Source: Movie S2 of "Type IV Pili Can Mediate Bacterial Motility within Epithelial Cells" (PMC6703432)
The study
The authors infect cultured human epithelial cells with the bacterium P. aeruginosa and use live imaging to ask what role twitching, a surface movement powered by type IV pili, plays once the bacteria are inside a host cell.

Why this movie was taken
It compares three strains in human corneal epithelial cells (hTCEpi). Top left: wild-type PAO1. Top right: pilA::Tn, which lacks type IV pili. Bottom left: pilT::Tn, which has pili but is defective in twitching. Bottom right is empty. Grey is wide-field DIC, showing the host cells. Green is GFP from a reporter plasmid in the bacteria (pJNE05) that reports expression of the type III secretion system and is used as a marker for intracellular bacteria. The antibiotic amikacin was in the medium from 3 h after inoculation to kill extracellular bacteria. ×40 magnification, one frame every 15 min; the printed clock (h:min after inoculation) runs from 04:00 to 09:45. Scale bars 20 µm.

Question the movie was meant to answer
Where is the green signal in the host cells over time, and does its distribution differ between the three strains?

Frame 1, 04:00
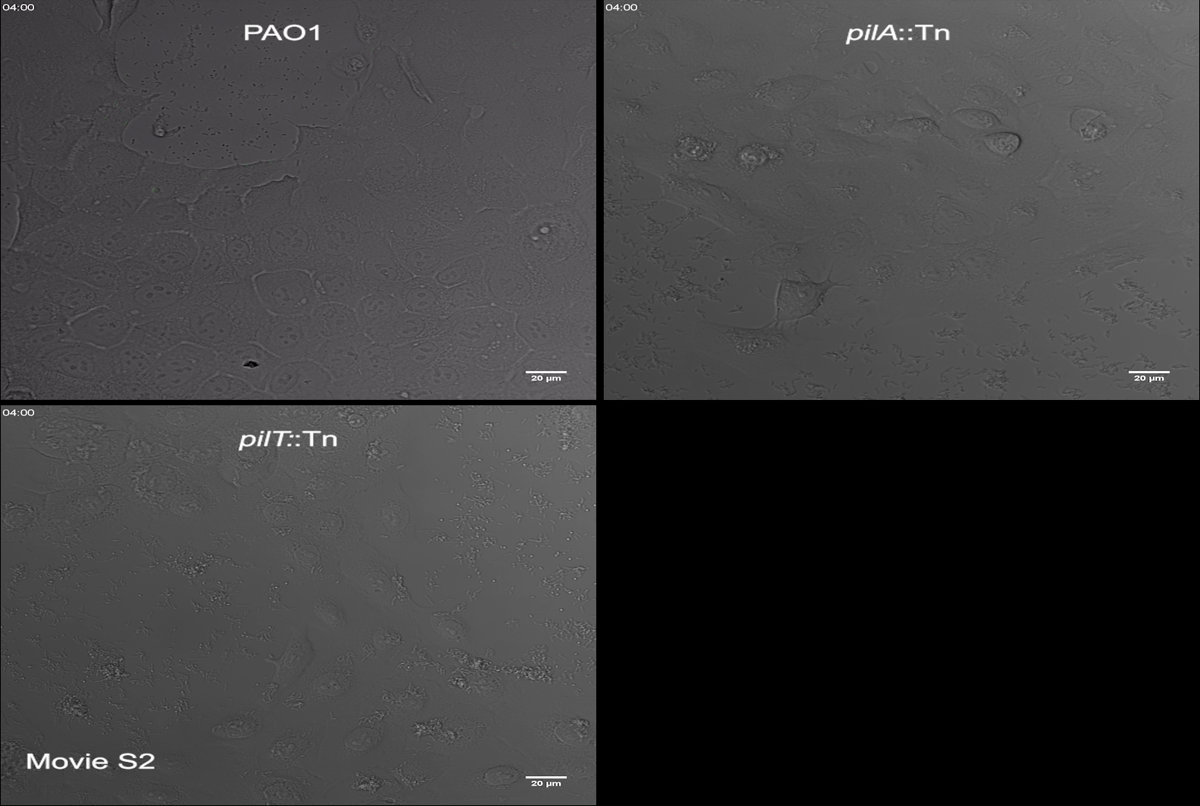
Human corneal epithelial cells have been invaded by *P. aeruginosa*, which can survive inside them using its type III secretion system (T3SS), a needle that injects effectors such as ExoS into the host. In other work, T3SS effectors let the bacteria escape or remodel vacuoles, replicate in the cytosol and drive membrane blebbing. Type IV pili are built from PilA and retracted by the PilT motor; repeated extension and retraction pulls the cell along a surface. Comparing the strains asks whether bacteria need that pulling to spread inside a host cell: without PilA there are no pili, and without PilT there are pili that cannot retract normally.

One hour into amikacin, the T3SS reporter is almost silent in all three strains, with at most a few faint specks in the wild-type field. Reporting bacteria are probably still few, or have not accumulated enough GFP; T3SS-off bacteria, which in other work can persist in vacuoles (PMC9765609), would not show at all. Most wild-type-infected cells are flat and spread, with clear nuclei and nucleoli, around a gap in the layer. Small rod-like bodies, probably amikacin-exposed extracellular bacteria, lie singly, in small rafts and in mounds in both mutant fields, so clumping outside cells does not separate hyperpiliated *pilT* from *pilA*. A few *pilA*-infected cells are already rounded, and host density differs between fields, so distribution should be judged cell by cell.

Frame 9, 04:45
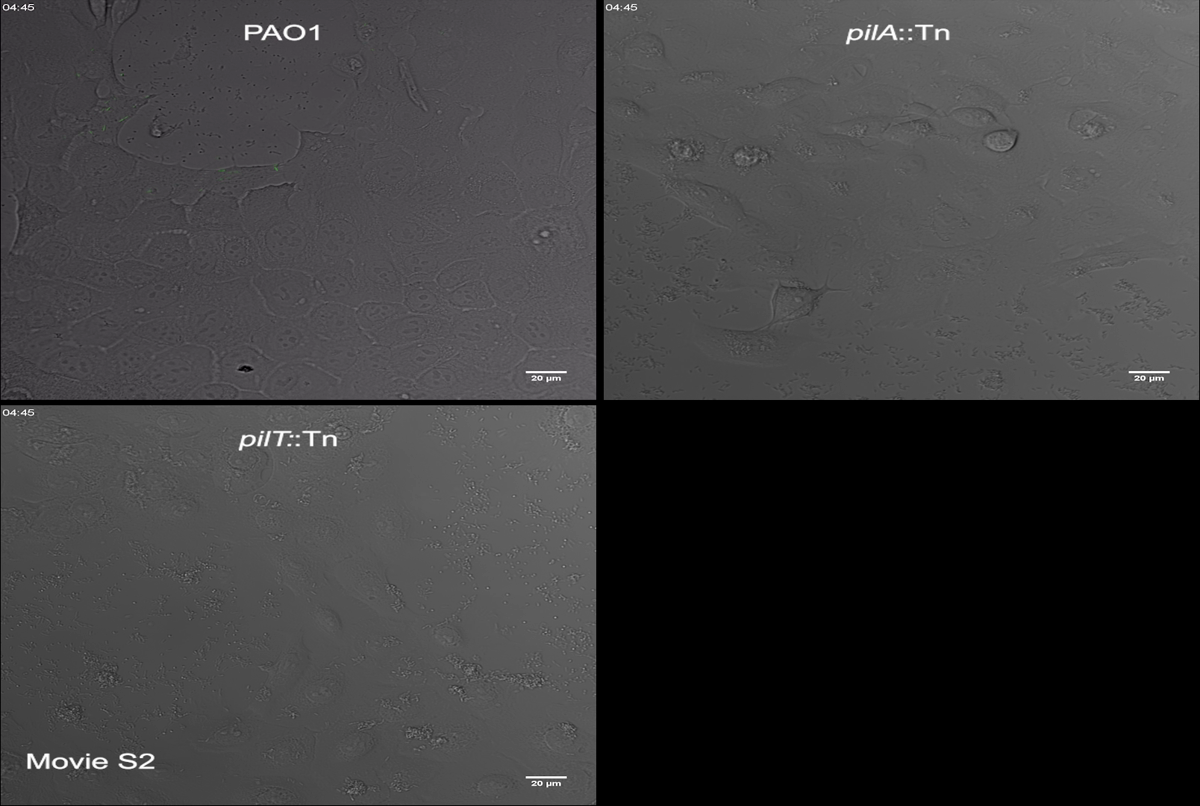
Wild-type bacteria are beginning to switch on the T3SS in two host cells that border the gap. Faint rods show in both by 04:15 and brighten to 04:45: some lie along the thin margin of one cell, and a similar amount is already scattered through a second cell that forms a corner of the gap. In other work, host contact and low calcium release the activator ExsA to drive T3SS genes. The lag probably includes the time needed for GFP to be made and mature. The small dark bodies in the open gap, probably bacteria, stay non-fluorescent, consistent with reporter activity being tied to the host cell.

The corner-cell rods are dispersed from the first frames in which they can be seen, so either they spread before the reporter came on or several bacteria entered separately. Rods seldom reappear in the same place 15 min later although the host margin hardly shifts, which fits bacterial movement, but newly lit bacteria could add to it.

Gap-edge cells may be easier to invade, since in other epithelia lost junctions and polarity expose susceptible membrane. Both infected cells remain spread, without obvious blebbing. Both mutants are still silent, so their distribution cannot yet be compared.

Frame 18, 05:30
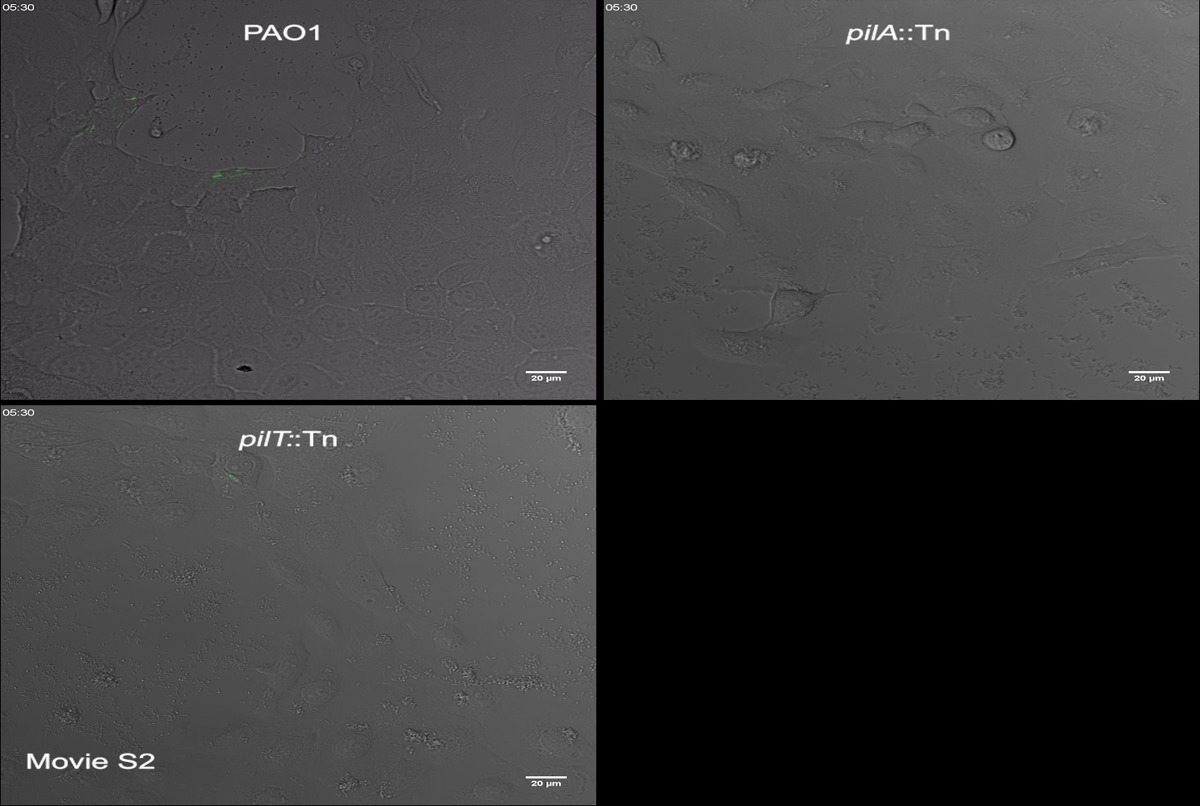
Wild-type bacteria now express the T3SS more strongly in the two gap-edge host cells. In the first cell, GFP brightens by 05:15 and gathers into an elongated group along the thin margin; in the corner cell the rods stay well separated and become brighter and more numerous. More GFP per bacterium, bacterial division and newly induced neighbours could all contribute. The corner-cell rods take up a largely new arrangement in each frame while the cell around them keeps its shape, which is what bacteria moving through cytosol would produce; 15 min spacing is too long to follow any one rod, so twitching is not yet shown. Both host cells remain spread, so bacteria are expressing the T3SS before any obvious host collapse. A few faint rods also appear in a cell beside a second gap at the edge of the field.

The first *pilT* signal is a trace at 05:15 that becomes one small, compact streak in a single cell by 05:30, so T3SS induction does not need normal pilus retraction. It is too early to call it confined. *pilA* bacteria show at most a barely visible trace, while the rods between their host cells neither light up nor visibly multiply, as expected under amikacin.

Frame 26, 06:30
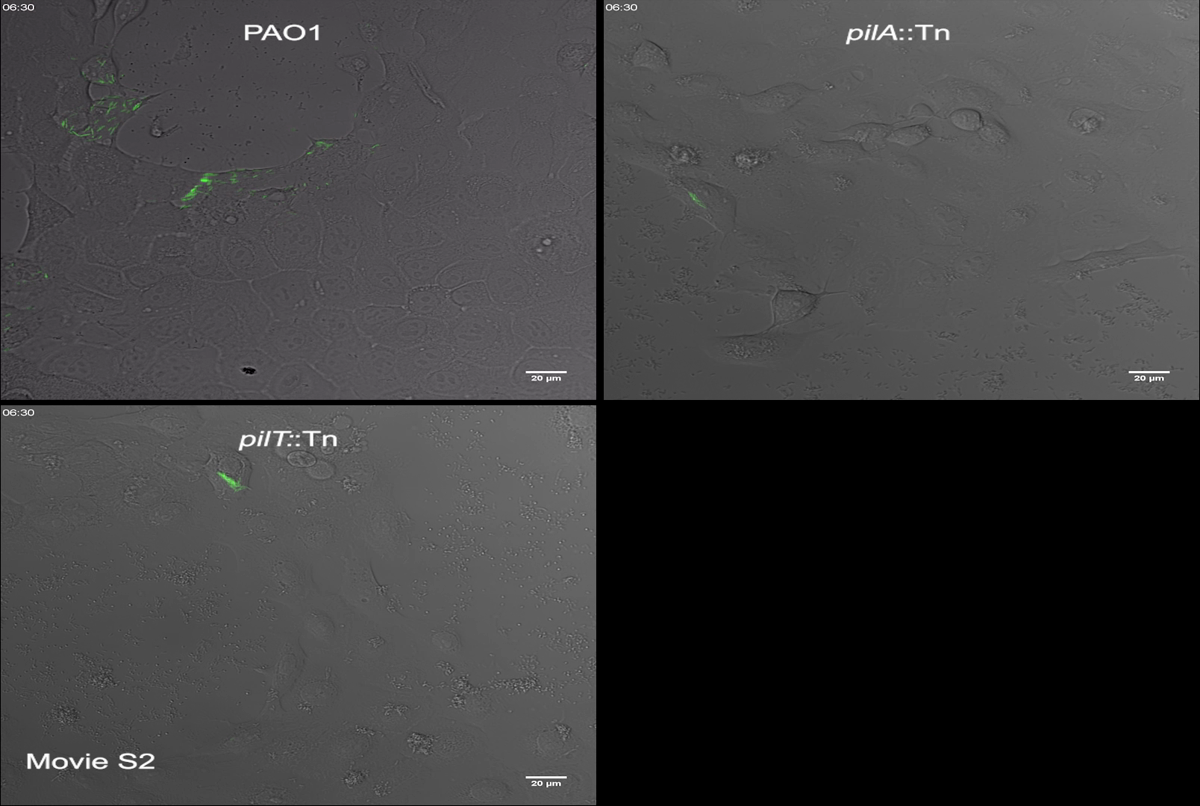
The strains now diverge: wild-type bacteria spread through their host cells, while both twitching mutants build up in one place. Between 05:30 and 06:30, the area of wild-type signal rises about sevenfold as GFP-positive PAO1 rods fill the first two gap-edge cells, and more appear farther along the gap and in cells beside a second gap at the edge of the field. A dense group also forms at one end of the first cell, so dispersal is not uniform. Division followed by pilus-driven movement would explain this, but the newly positive cells could be separate late invasions rather than cell-to-cell spread.

In *pilT*, the original streak brightens and lengthens without scattering, as if daughters stay beside one another. *pilA* bacteria first signal clearly at 05:45, also as a compact streak in one spread cell, so pili are not needed for entry or T3SS induction. Each mutant streak keeps its place from frame to frame, whereas wild-type rods keep rearranging within hosts that are still spread. One infected cell per mutant is still thin evidence.

Large clear blebs appear beside the *pilT*-infected cell by 06:15, apparently without GFP-positive bacteria inside; which cell made them is unclear.

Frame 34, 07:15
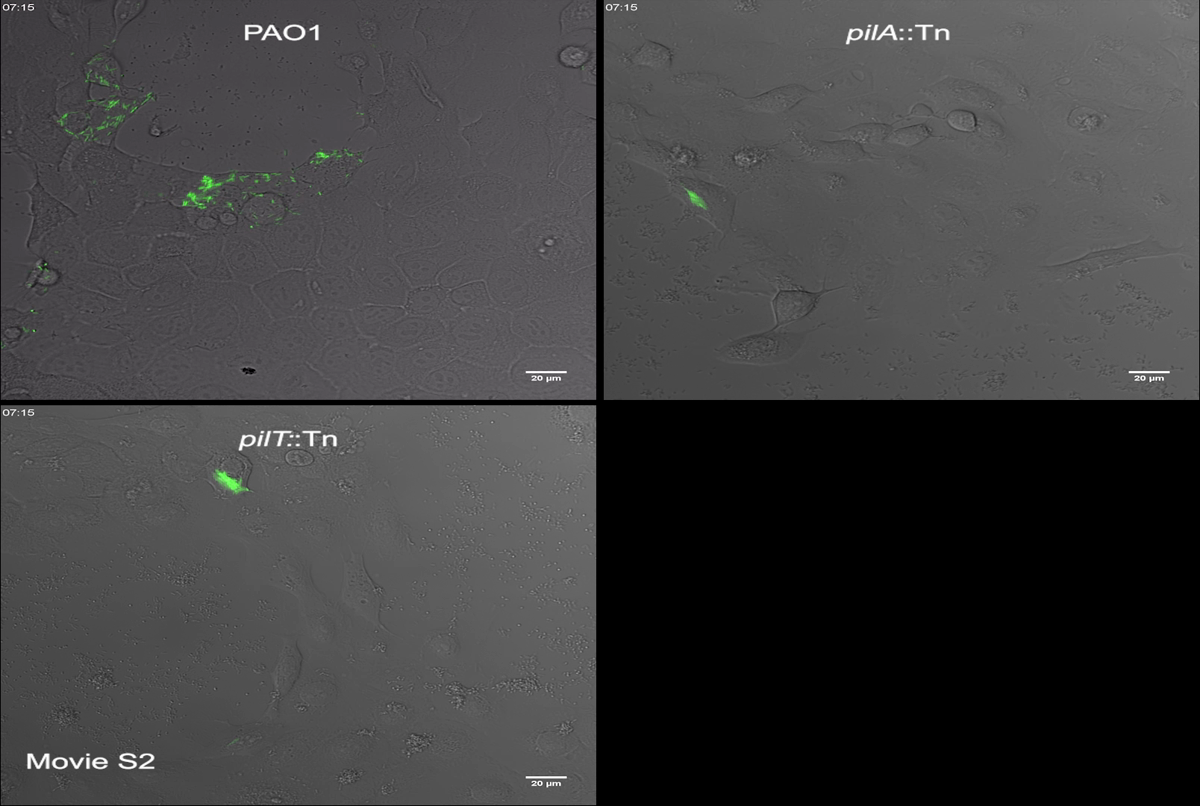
Wild-type bacteria now occupy much of their gap-edge host cells, while both mutants keep growing in place. Between 06:30 and 07:15, PAO1 rods fill more of each infected cell, and the dense group at one end of the first cell broadens into looser clusters, so even packed daughters seem able to separate. In *pilT*, the streak thickens into a solid, brighter mass and its area doubles; in *pilA*, it becomes a short spindle of more than twice its earlier area. Since both mutant groups enlarge without scattering, poor spread is unlikely to reflect failed growth alone, although GFP accumulation adds to the enlargement. A very faint second *pilT* patch is starting in another cell.

Wild-type hosts are beginning to fail. Rounded, bleb-like bodies swell beside the first cell from 06:30, with rods around the largest and, by 07:15, over or inside it, though that one could be a rounding nucleus or neighbour. Beside the second gap, a GFP-positive cell contracts abruptly by 07:00, probably from T3SS effector toxicity. The *pilA*-infected cell stays spread.

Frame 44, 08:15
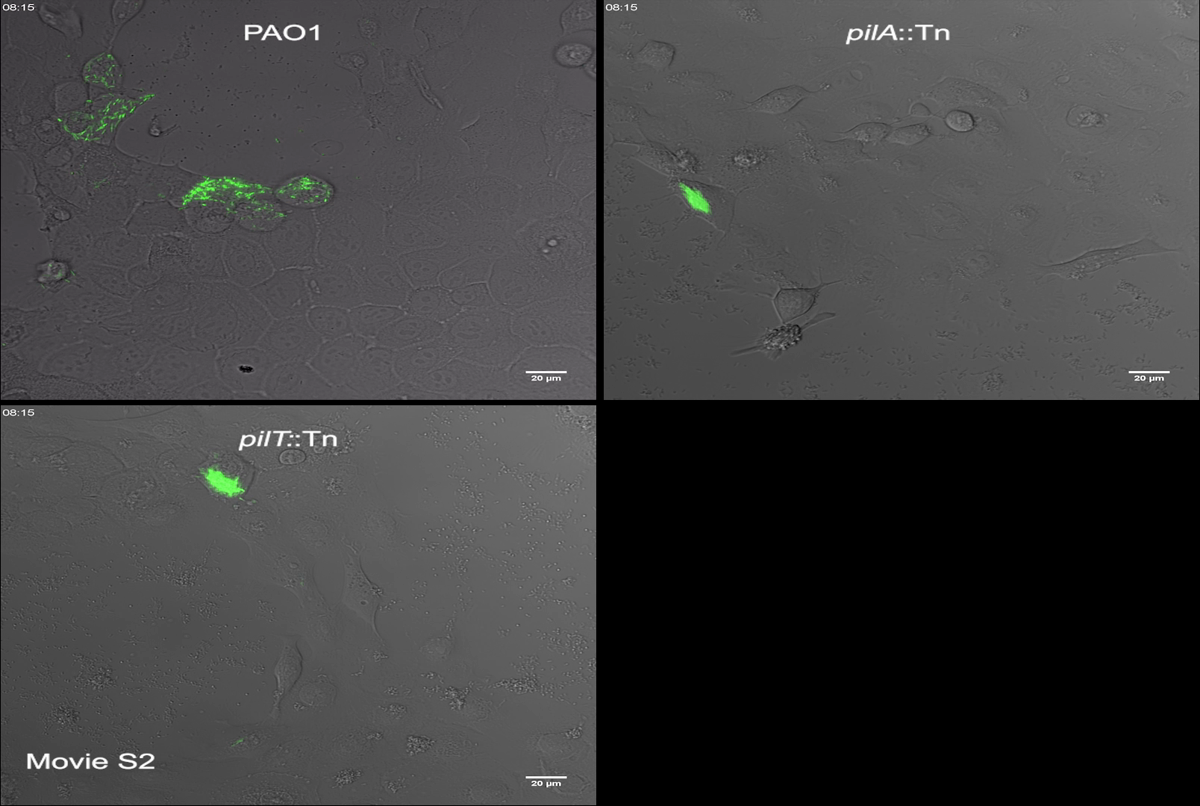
Wild-type-infected hosts are now losing their spread shape, while mutant bacteria still grow as single masses. One gap-edge cell contracts into a ball by 07:30, carrying its rods inward and leaving a GFP-positive rod on the bare surface. T3SS effectors such as ExoS, which disable Rho-family GTPases and disrupt actin, could explain this. Rounding repacks rods, so the spread cells remain the better evidence for motility. The corner cell still holds well-separated rods, but from about 07:45 they and those in the first cell mostly keep their places between frames, and total wild-type signal is levelling off. Dimming host membranes may be letting amikacin in, or crowding may hold the rods. Beside the second gap, the collapsed cell loses about half of its GFP at 07:45 and keeps the rest. Faint, scattered rods appear from 07:45 in another gap-edge cell next to the corner cell.

*pilT* bacteria form a larger solid mass, and clear blebs crowd around it at 08:00 but subside by 08:15; a few faint rods lie apart from it, so confinement is not absolute. The faint second *pilT* patch is now a small compact streak. The *pilA* spindle thickens inside a still-spread cell. A GFP-negative neighbour contracts into a beaded ball between 08:00 and 08:15, so host contraction alone does not report reporter-positive bacteria.

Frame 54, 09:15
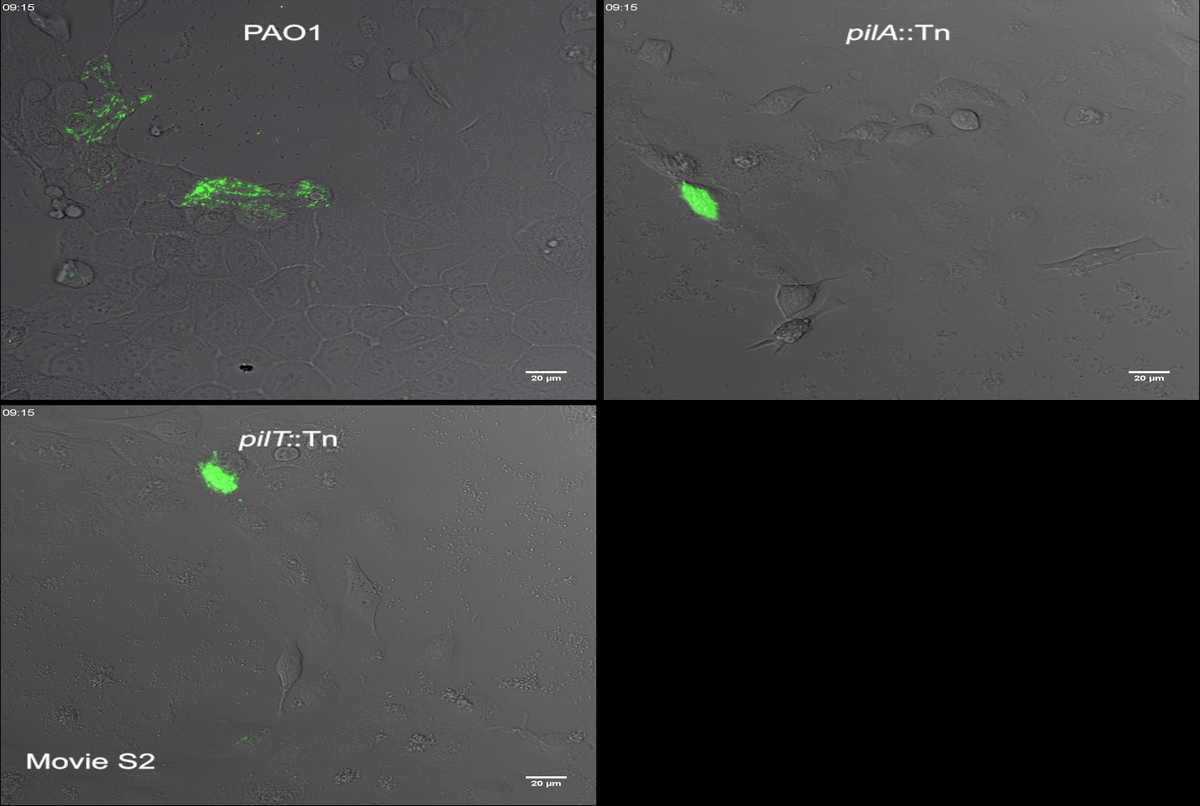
Bacterial growth now tracks the state of the host: wild-type and *pilT* bacteria stop increasing as their hosts fail, while *pilA* bacteria keep growing in a spread cell. Wild-type signal levels off after 08:15, and rods in the two older gap-edge cells hold nearly the same places from frame to frame. The PAO1-filled ball stays round until 09:00 and loses its sharp outline by 09:15, with almost as many rods, about as bright, left behind. A rounded cell in the other infected group loses its outline earlier, by 08:45. In related work on these cells, bacteria stop moving and replicating once the host membrane leaks and amikacin enters (PMC8853526); that is the likely cause here, though no dye reports leakage. In the neighbouring cell lit since 07:45, rods increase around the nucleus and still rearrange. Late entry, delayed induction or spread from the dying neighbours could each have seeded it.

The *pilA* spindle widens into a solid diamond of nearly twice the area, so bacteria lacking pili can fill more of a host by growth alone, pushing outward without dispersing. The *pilT* host rounds up by 08:45, when its mass stops enlarging. A short spur of rods extends from that mass and a speck lies just outside the cell, so confinement is not absolute. The small second *pilT* streak has not grown, and a faint speck persists in a separate cell.

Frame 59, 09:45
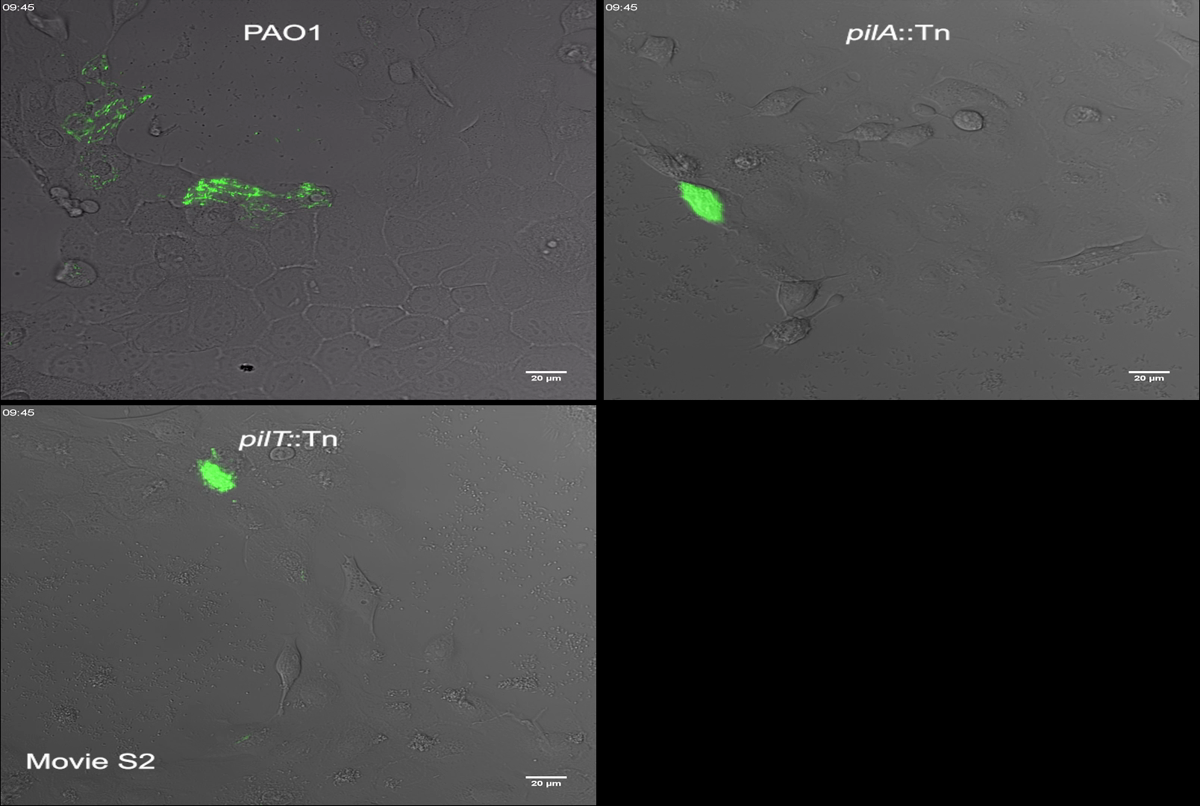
Wild-type bacteria end the movie dispersed through their hosts, while both mutants remain packed where they grew. PAO1 rods still form an open network in the corner cell, and a denser one in the first gap-edge cell, whose signal declines slightly; most of these rods no longer change place. The cell that lit up late is the exception: its rods increase and still rearrange, so its cytosol probably remains protected from amikacin. Beside the second gap, the rounded host keeps its small remaining group of rods. The *pilA* diamond enlarges by about a third in 30 min inside a host that is still attached and spread, so growth clearly continues. The large *pilT* mass is steady in its rounded host; the speck outside it fades rather than seeding a new group, and its short spur of rods persists. The small second *pilT* streak stays compact.

Hyperpiliated *pilT* bacteria might simply stick together, but *pilA* bacteria clump without any pili. The shared defect is twitching, so pilus retraction is the likeliest driver of spread. One large infected site per mutant and unequal host density limit the comparison.

The GFP-negative cell that contracted in the *pilA* field pulls in its thin processes and becomes smoother and broader again by 09:45, so its contraction need not have been death.

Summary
*P. aeruginosa* that has entered corneal cells switches on its T3SS, multiplies, and damages its host; whether daughters leave their birthplace appears to depend on twitching. At 04:00 the reporter was nearly silent. Wild-type bacteria lit up from 04:15 in two spread host cells bordering a gap, already as separate rods in one of them. *pilT* bacteria first appeared at 05:15 to 05:30 and *pilA* at 05:45, each as one compact streak, so induction needs neither pili nor normal retraction.

By 07:15 wild-type rods were scattered through several hosts, while each mutant streak was thickening in place. Wild-type hosts then failed: one beside a second gap contracted by 07:00 and lost about half of its GFP at 07:45, and a gap-edge cell balled up by 07:30 and lost its outline by 09:15. T3SS effectors probably contributed. Wild-type rods in the older hosts largely stopped moving from about 07:45 and stopped increasing after 08:15; *pilT* growth stopped at 08:45 as its host rounded. At 09:45 wild-type rods formed networks, *pilA* a solid, still growing diamond and *pilT* a dense mass.

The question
Yes, the distribution differs. Wild-type bacteria are dispersed through much of each infected host, with some dense groups, and appear in several cells. *pilA* and *pilT* bacteria remain in compact masses that enlarge where they began. The clearest frames are 06:30 to 07:15, before most wild-type hosts round up; 09:45 shows the pattern persists. Until about 07:15 wild-type rods also take up new positions between most frames, whereas even a small, dim *pilT* group stays put.

The movie answers clearly for these fields, but only partly for the strains generally: each mutant has one large infected site, *pilT* a spur and a few specks beside it, and host density differs. Twitching is the likeliest cause, because both mutants share that defect, but individual bacteria cannot be tracked at 15 min intervals. A companion movie supports this: *pilA* and *pilT* clean deletions also form single compact masses, and strains given the gene back are again spread through their hosts, with some bright clumps. The reporter cannot show T3SS-off bacteria.

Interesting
1. Wild-type signal begins in, and largely stays in, cells bordering the main gap or a second gap at the edge of the field, while most of the packed layer stays negative. Edge cells may expose susceptible basolateral membrane, or bacteria may gather there; in airway cells they swim to scratch wounds and need pili to bind well (PMC4816407). Moderate confidence in the pattern, low in the cause, from one field. Test: scratch wounds, scoring infection against distance from the edge and polarity markers.

2. Growth and movement seem to last only as long as the host. Wild-type and *pilT* bacteria stalled as their hosts rounded or faded, while *pilA* bacteria kept growing to 09:45 in a spread host, and wild-type rods kept rearranging in the cell lit last. Amikacin entering leaky hosts would explain this, as in related work (PMC8853526); crowding is another possibility. The *pilT* host failed too, so packing bacteria in one place does not spare the host. Moderate confidence in the timing, low in the cause. Test: repeat with a membrane-integrity dye, matched for bacterial load, with effector mutants.

3. The *pilA* group grew as a spindle, then a diamond, rather than a round colony. Side-by-side rod packing, host cytoskeleton or a vacuole could shape it. Confident of the shape, unsure of the cause. Test: confocal imaging with actin and LAMP1 markers, with and without actin disruption.

